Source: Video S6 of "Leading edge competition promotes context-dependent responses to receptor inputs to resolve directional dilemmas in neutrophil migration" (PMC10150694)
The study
The authors let human HL60 neutrophil-like cells follow a chemoattractant (fMLF) through microfluidic channels 6 µm wide and 3 µm high. Oval obstacles split the channel into two equal branches. They ask how a cell with two competing fronts settles on a direction, and whether local receptor activation affects this.

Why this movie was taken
It is one of the optogenetic tests. The cell expresses parapinopsin, a light-activated Gi-coupled receptor, and a red/far-red FRET sensor for Cdc42 activity. Left panel: raw sensor fluorescence (grey). Right panel: Cdc42 FRET ratio, blue low (0.93) to yellow high (1.15). A magenta circle marks 407 nm light pulses to one cell edge. Frames every 3 s, clock 0 to 255 s; scale bar 25 µm. The protocol is unsure: the file's caption describes late stimulation of the left front, once both fronts extend at least 6.6 µm past the apex; the printed label, "late reversal", is the authors' name for stimulating a side that has already retracted to the apex.

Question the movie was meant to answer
Does late local receptor activation affect the cell's direction and its Cdc42 activity, and if so, how?

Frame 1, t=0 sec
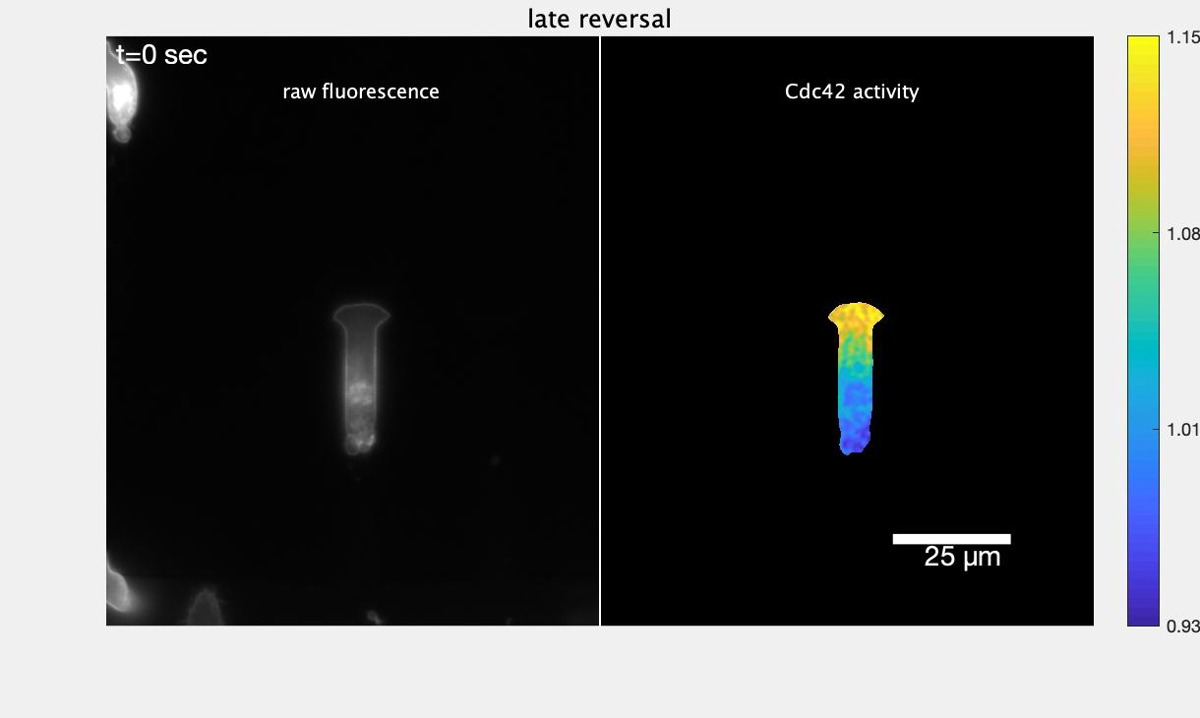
This HL60 neutrophil-like cell is polarized and its front is just reaching the obstacle that divides its channel. Most of the cell still fills the channel as a column about 30 µm long, while its leading edge flares to nearly twice the nominal channel width where the channel opens toward the two branches. The edge is still a single dome, with no dip or separate lobes.

In neutrophils, fMLF acts through Gi-coupled receptors to activate Cdc42 and Rac at the front, where actin pushes the membrane forward; RhoA and myosin II contract the rear, and membrane tension acts as a long-range inhibitor of additional fronts (PMC8595366, PMC4900667). Fronts may also share limited components, so normally one wins and the other retracts.

Here the Cdc42 sensor shows a single steep axis: activity is near the top of the scale across the flared front, falls through the mid-body and is lowest at the tail. Neither side is clearly ahead in extension or Cdc42 activity, so the cell appears undecided. The sensor ratio reports activity rather than sensor amount, since raw fluorescence is brighter toward the rear, where the cell is probably thicker or richer in organelles.

No light pulse is marked. The experiment asks whether parapinopsin, giving local Gi signal at one edge, can influence Cdc42 and the cell's choice of branch.

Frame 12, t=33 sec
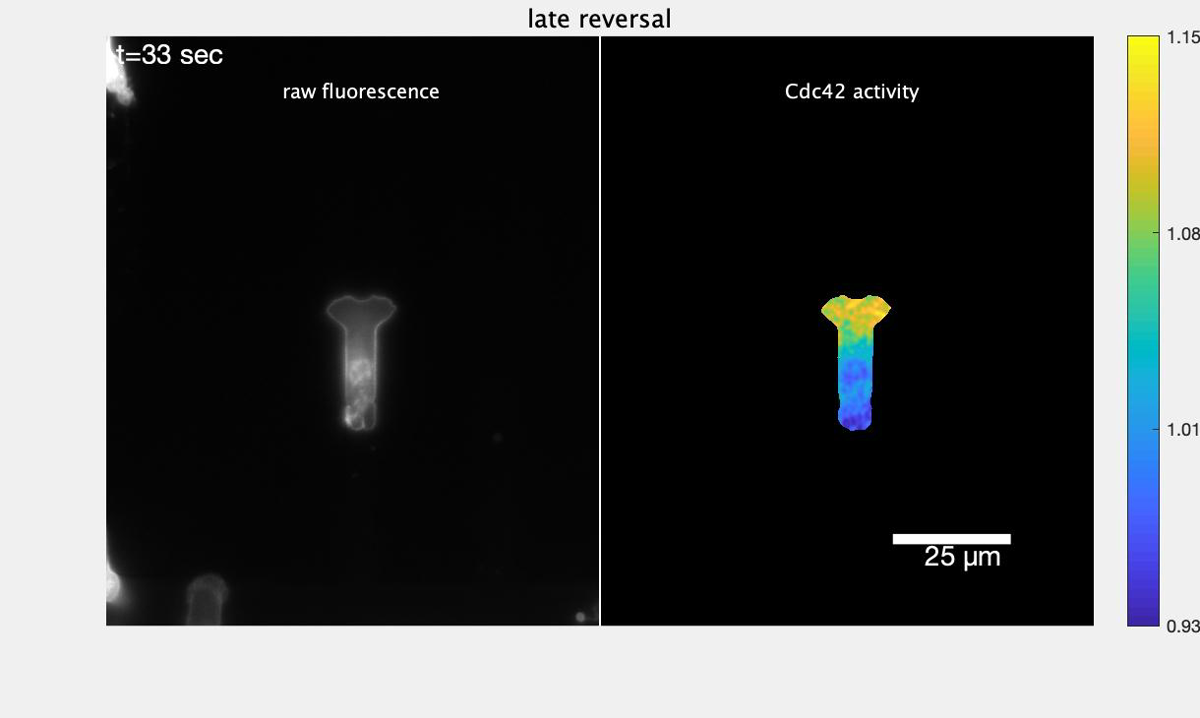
The cell is splitting its single front into two, while its rear keeps moving up and supplies material. The leading edge has gone from smoothly domed to flat to dipped in the middle, with a lobe on each side, and it now spans about 15 µm, up from 12. The dip first shows at about 18-21 s and probably marks contact with the obstacle tip, because the middle of the front stops there while both sides go on.

The tail advanced about 5 µm but the middle of the front only about 1 µm, so the cell shortened and widened. Rounded blebs come and go at the tail, consistent with myosin contraction raising pressure there.

The lobes extend almost equally. Cdc42 activity has eased across the whole front, and from about 21 s the right lobe has stayed very slightly higher. This could be an early bias without any light pulse, though a difference this small could still reverse.

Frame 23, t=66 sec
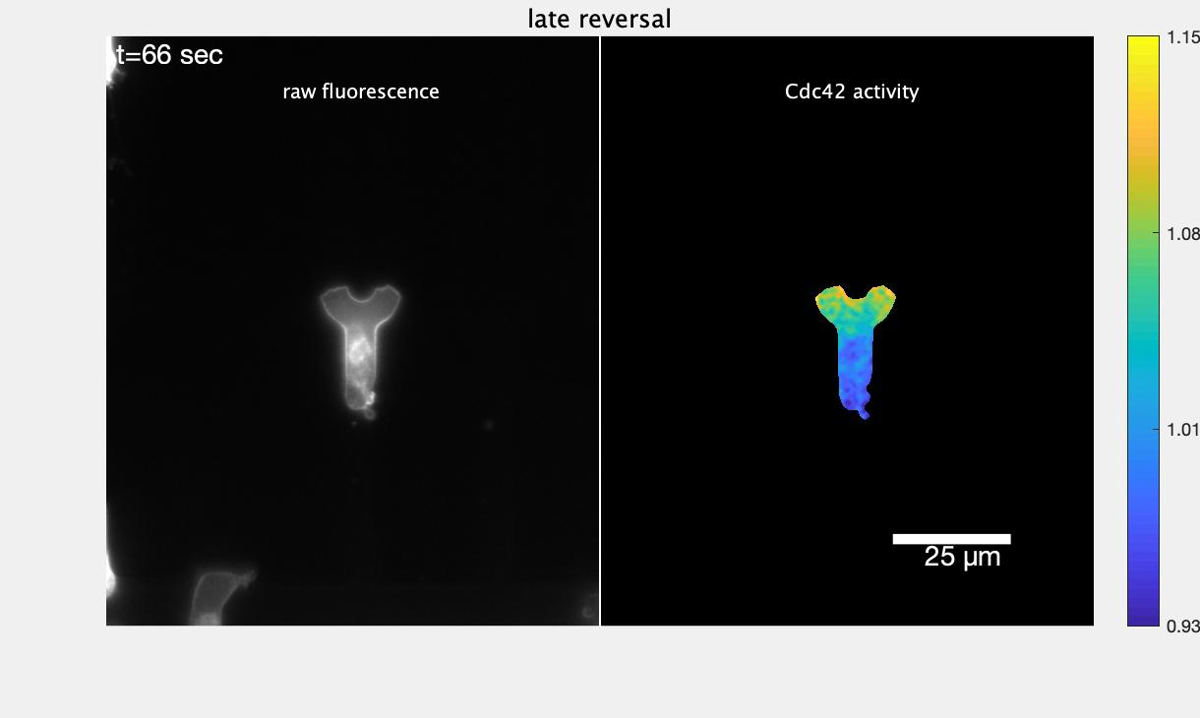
The cell now has two separate fronts competing on nearly equal terms, and neither is winning. Both lobes have grown about 2 µm up their branches while the membrane between them has stayed put. The notch is now roughly 3 µm deep, supporting the idea that the obstacle tip holds the middle back.

Active Cdc42 has divided with the front: the continuous high band has become two high zones along the lobe edges, with lower activity between and behind them. Peak activity has also fallen, perhaps because a limited pool of activators is shared by two fronts, or because rising membrane tension restrains both. The slight right-sided lead noted earlier has not grown, so it was probably not a decision.

The tail advanced about 4 µm, still blebbing, and the bright mid-body organelles moved up with it, so contraction keeps pushing material forward. No pulse is marked, and the lobes remain short of the 6.6 µm caption criterion, so this symmetry arose without light.

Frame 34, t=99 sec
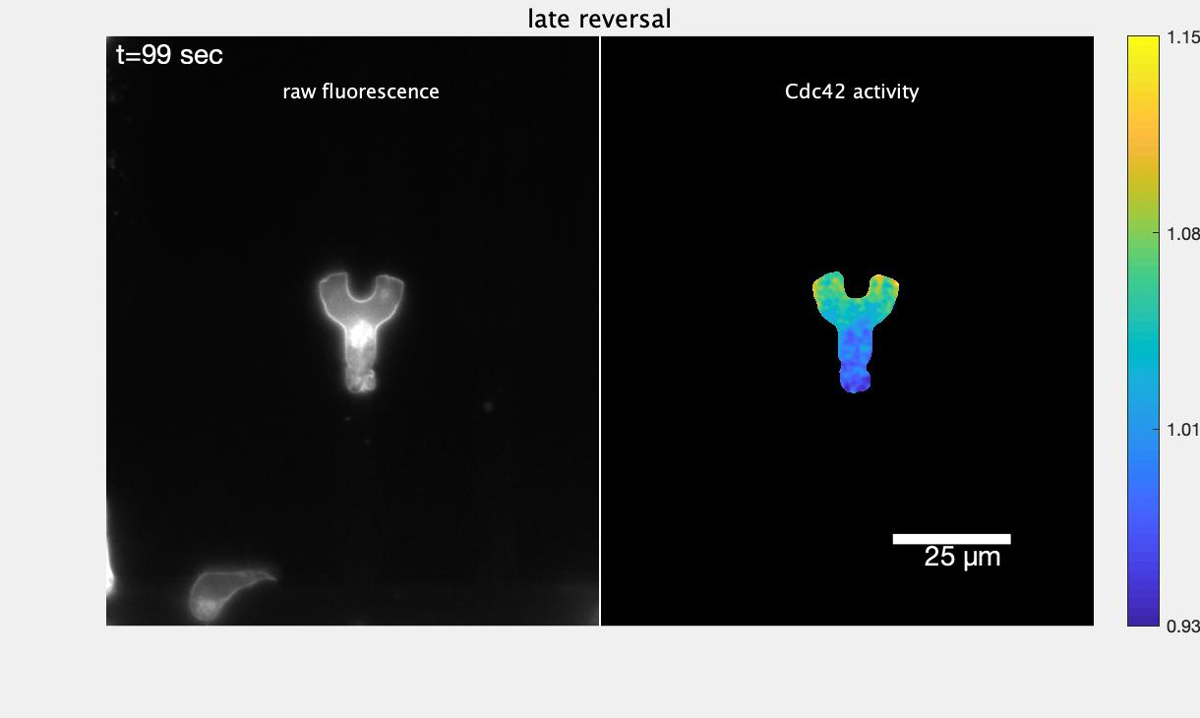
The cell is still feeding two fronts at once, and the competition is unresolved. The left lobe has grown about 3 µm up its branch and the right about 2.3 µm, while the membrane between them stays pinned, so they now reach about 6.0 and 5.3 µm past the notch. A small left lead has been present since about 81 s. The tail advanced roughly 4-5 µm and now ends in a rounded bulge behind a slight waist, while the bright organelles have gathered just below the fork. Rear contraction is probably packing cell contents against the junction.

Cdc42 activity at the two fronts has gone on falling slowly since the cell arrived, which fits sharing of activators or rising tension but does not tell them apart. On top of that it recovered briefly in both lobes until about 87 s, strongest on the right, then dropped in both within 3 s. The cell body dipped at about the same time and the lobes kept advancing, so part of this abrupt drop may be a whole-image ratio shift, not signalling.

At 99 s the right tip has slightly higher Cdc42 although the left reaches farther, so Cdc42 does not mark the leader. No pulse is marked, and the lobes remain short of 6.6 µm.

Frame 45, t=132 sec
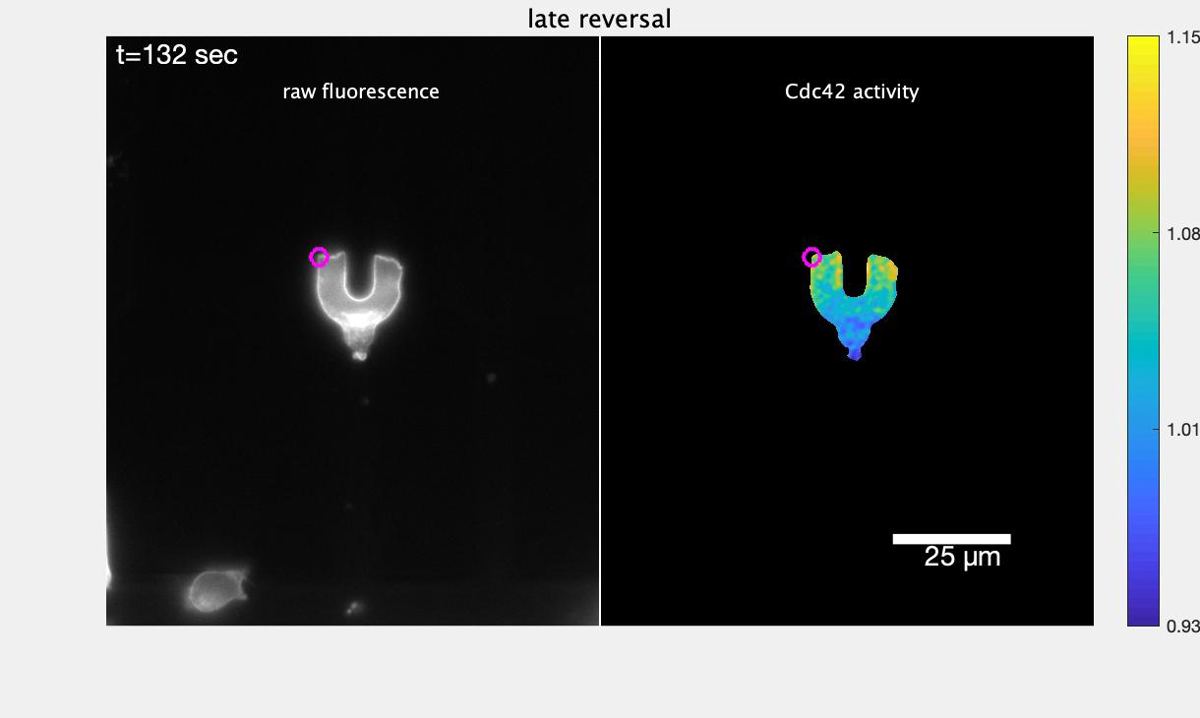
The cell is now receiving light-driven Gi input at its left front, yet both fronts keep advancing and neither has won. Pulses are marked from 114 s, just after the left lobe passed about 7.4 µm beyond the notch and the right reached 6.6 µm. This matches the caption's late stimulation of an extended front once both pass 6.6 µm, not rescue of a retracted one. The left lobe already led by almost 1 µm.

Cdc42 shows no clear response to the light so far. Before the pulses the two fronts were equally active within their usual flicker, and during the first 18 s of pulses they remain so: both are fairly high at 120 s, both dip at 123 s and both recover by 129 s. By 132 s the unpulsed right outer edge is at least as active as the left front. Parapinopsin can raise Cdc42 locally within about 10 s in such cells (PMC8595684), so an already active front may be adding little, or the dose reaching the cell may be small; at 132 s the marked spot straddles the lobe's outer corner, half off the cell.

The lobes now extend roughly 9-10 µm, with the left slightly ahead, as before the pulses. The rear advanced about 7 µm, shrinking to a short taper as organelles packed into the fork, so little trailing cell body remains to feed both fronts.

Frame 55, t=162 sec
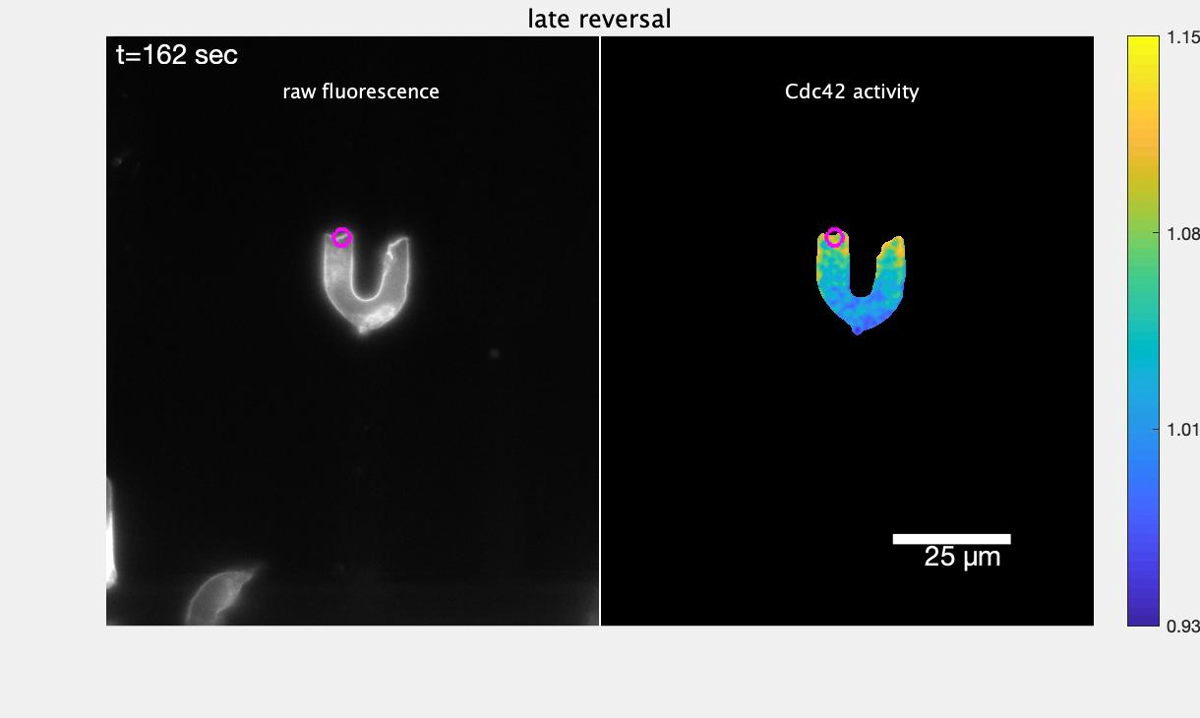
The cell still has two fronts, but the unstimulated right one is losing breadth while the pulsed left one stays blunt and fills its branch. Both tips have gained about 4 µm, so neither has retracted. The right tip paused at 138-144 s, letting the left lead by nearly 2 µm, then caught up to within about 1 µm. From about 147 s the right lobe's inner side buckled into bright membrane folds and fell back, leaving a slanted tip advancing along the outer wall; just behind the tip the lobe narrowed from nearly 7 to about 5 µm. This could be an early sign of a weakening front, or a passing ruffle or partial collapse.

Cdc42 does not follow the light. Activity was higher on the left at 138 s, similar at both tips at 147 s, low in both at 153 s and high again in both by 162 s, with no average difference between sides. The cell body dipped with the tips at 153 s, so some of this shared flicker may be a measurement shift. The light dose was also uneven: the marked spot lay toward the lobe's inner side at 135-144 s, partly off the cell, and returned to the tip from 147 s.

The tail has shortened about 5 µm to a small nub. The brightest organelles have shifted about 3 µm toward the base of the right branch, so the bulk of the cell contents is not yet following the stimulated front, although a fainter granular patch now lies behind the left tip.

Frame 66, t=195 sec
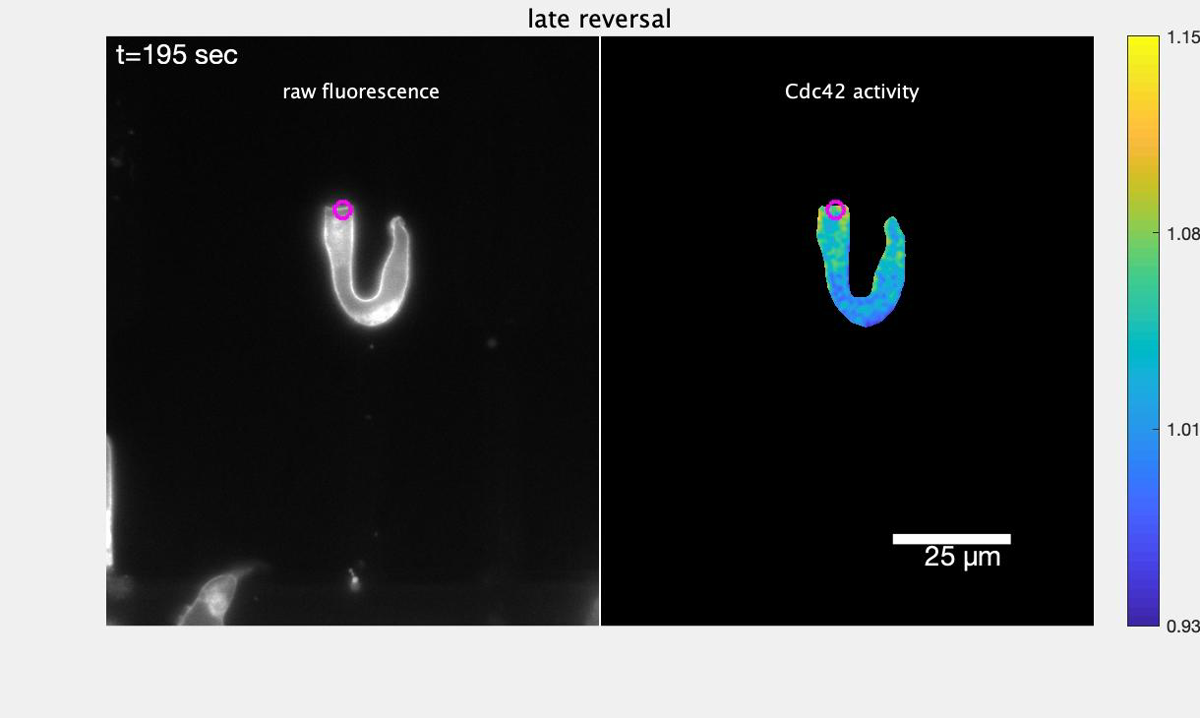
The cell is beginning to favour its pulsed left front, although the right front has not retracted. The left tip gained about 6 µm and still spans its branch. The right gained about 4 µm, pausing at 183-189 s, so the left's lead has grown to roughly 2.5 µm. The right front briefly broadened again at about 165-171 s, then its inner side fell back, thinning it from about 6 to under 4 µm and leaving a finger with a small knob. The earlier slant was therefore probably a sign of real weakening, with actin pushing along too little edge to fill the branch.

Cdc42 does not explain this simply. The two sides stayed equal on average through 189 s while the right front was already narrowing; the drop at 180 s hit both tips and the body. Only at 192-195 s does the right tip fall below the left. A light effect is possible, but the left already led slightly before the pulses.

The tail nub was absorbed by about 174 s, making the fork's rounded base the rear. The brightest organelles remain there, toward the right branch, while a second granular patch sits behind the left tip and the left arm narrows behind it. Most of the contents have therefore not followed the leading front.

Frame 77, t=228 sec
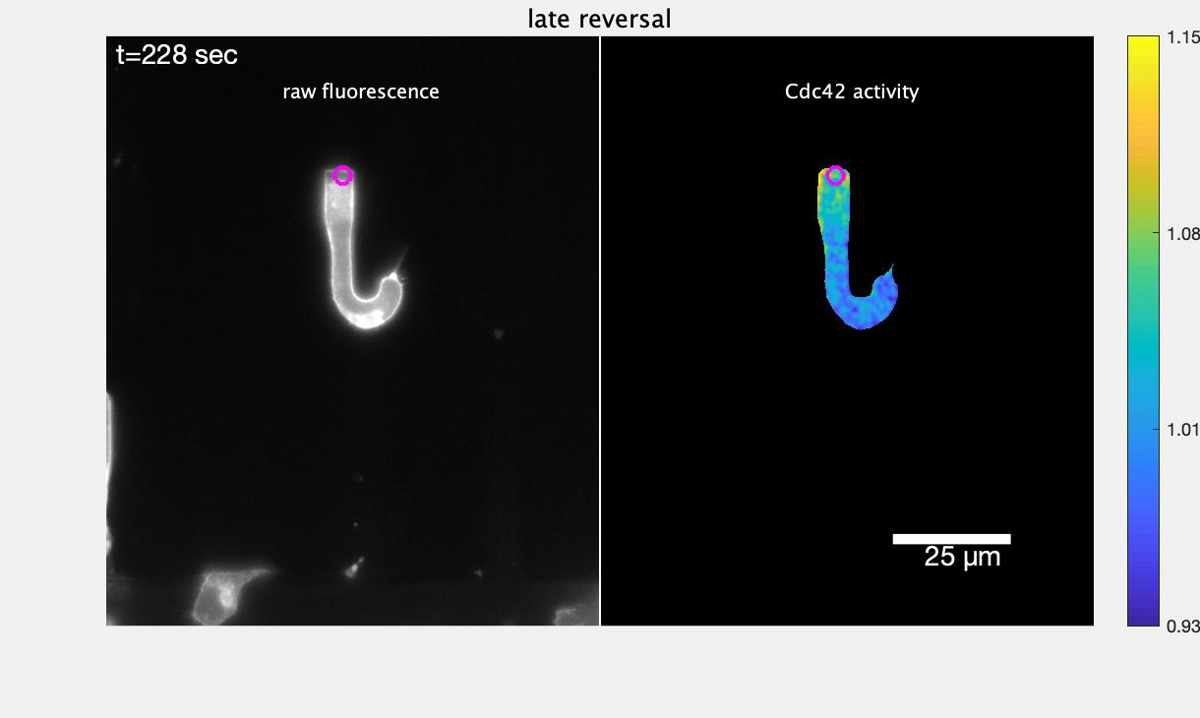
The cell has resolved the competition: its pulsed left front wins and the right front becomes the rear. The right finger stalled until about 201 s, then retracted about 11 µm, fastest from 210 to 219 s. It now ends in a rounded stump with a thin trailing strand, probably a retraction fibre still stuck to the channel. This looks like myosin contraction taking over where protrusion failed.

The left front advanced about 8 µm, speeding up modestly as the right collapsed, as expected if retraction eases tension or frees shared components.

Cdc42 is back to a single axis, and the losing arm lost it in two steps. The right tip rebounded briefly at 198 s, then fell well below the left tip by 201 s, when the finger had stalled but not yet shortened appreciably. Its shaft stayed moderately active until about 210 s and was low by 213-216 s, while the left front stayed active. Loss of Cdc42 at the tip thus coincided with the stall, and loss along the arm followed as it retracted; this order does not show which caused which.

The bright organelles slid back from the right branch toward the middle of the fork as retraction proceeded.

The left already led before light, so this outcome is not a reversal and cannot by itself be credited to the pulses.

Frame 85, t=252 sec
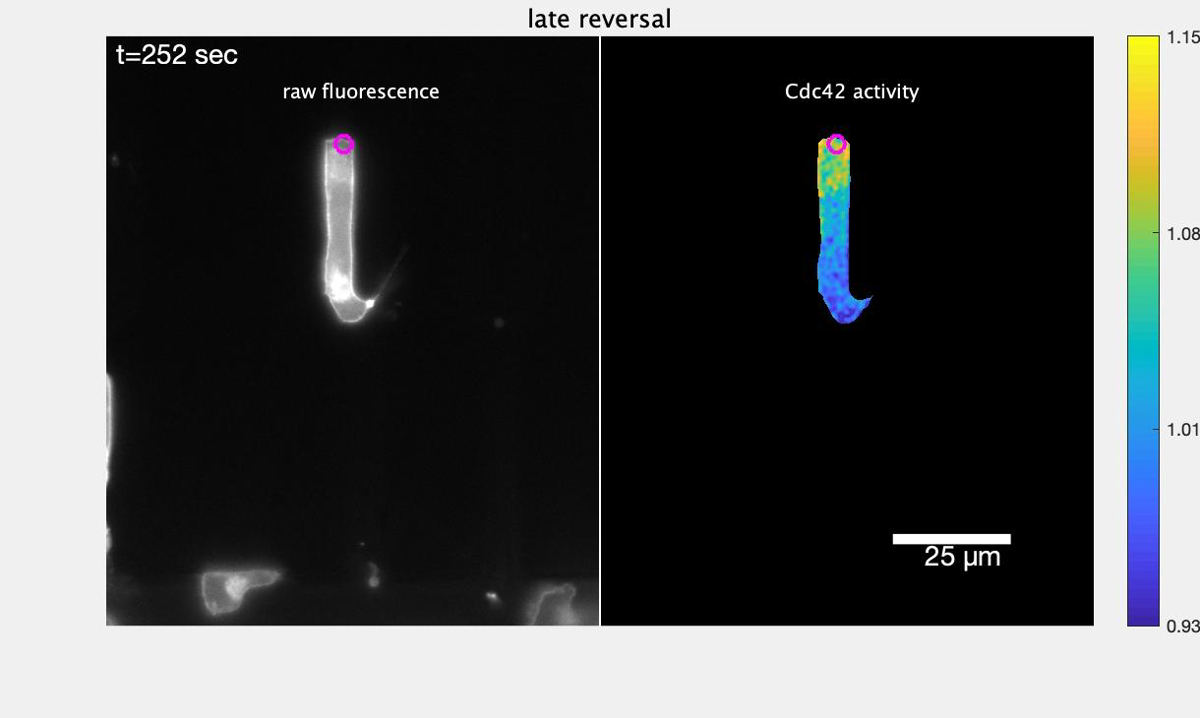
The cell has nearly finished turning its former right front into a tail, and its body now follows the winning left front. That front advanced about 6 µm, roughly its earlier pace, while the right stump shrank to a small hook at the fork. The strand lengthened to about 13 µm with its far end fixed, supporting a retraction fibre. The bright organelles, which had slid back to the fork's base by 228 s, moved about 9 µm into the base of the left arm, probably driven by rear contraction. Their shift accompanied and followed the right arm's retraction, so they did not lead the decision.

Cdc42 forms one steep gradient, lowest in the hook. From about 243 s, activity rose and spread several micrometres behind the left tip. Pulses may contribute, but they had already continued for over two minutes without a steady rise, so release from competition is at least as plausible.

Late stimulation thus accompanied, but did not demonstrably cause, the left front's win; this single cell lacks an unstimulated comparison.

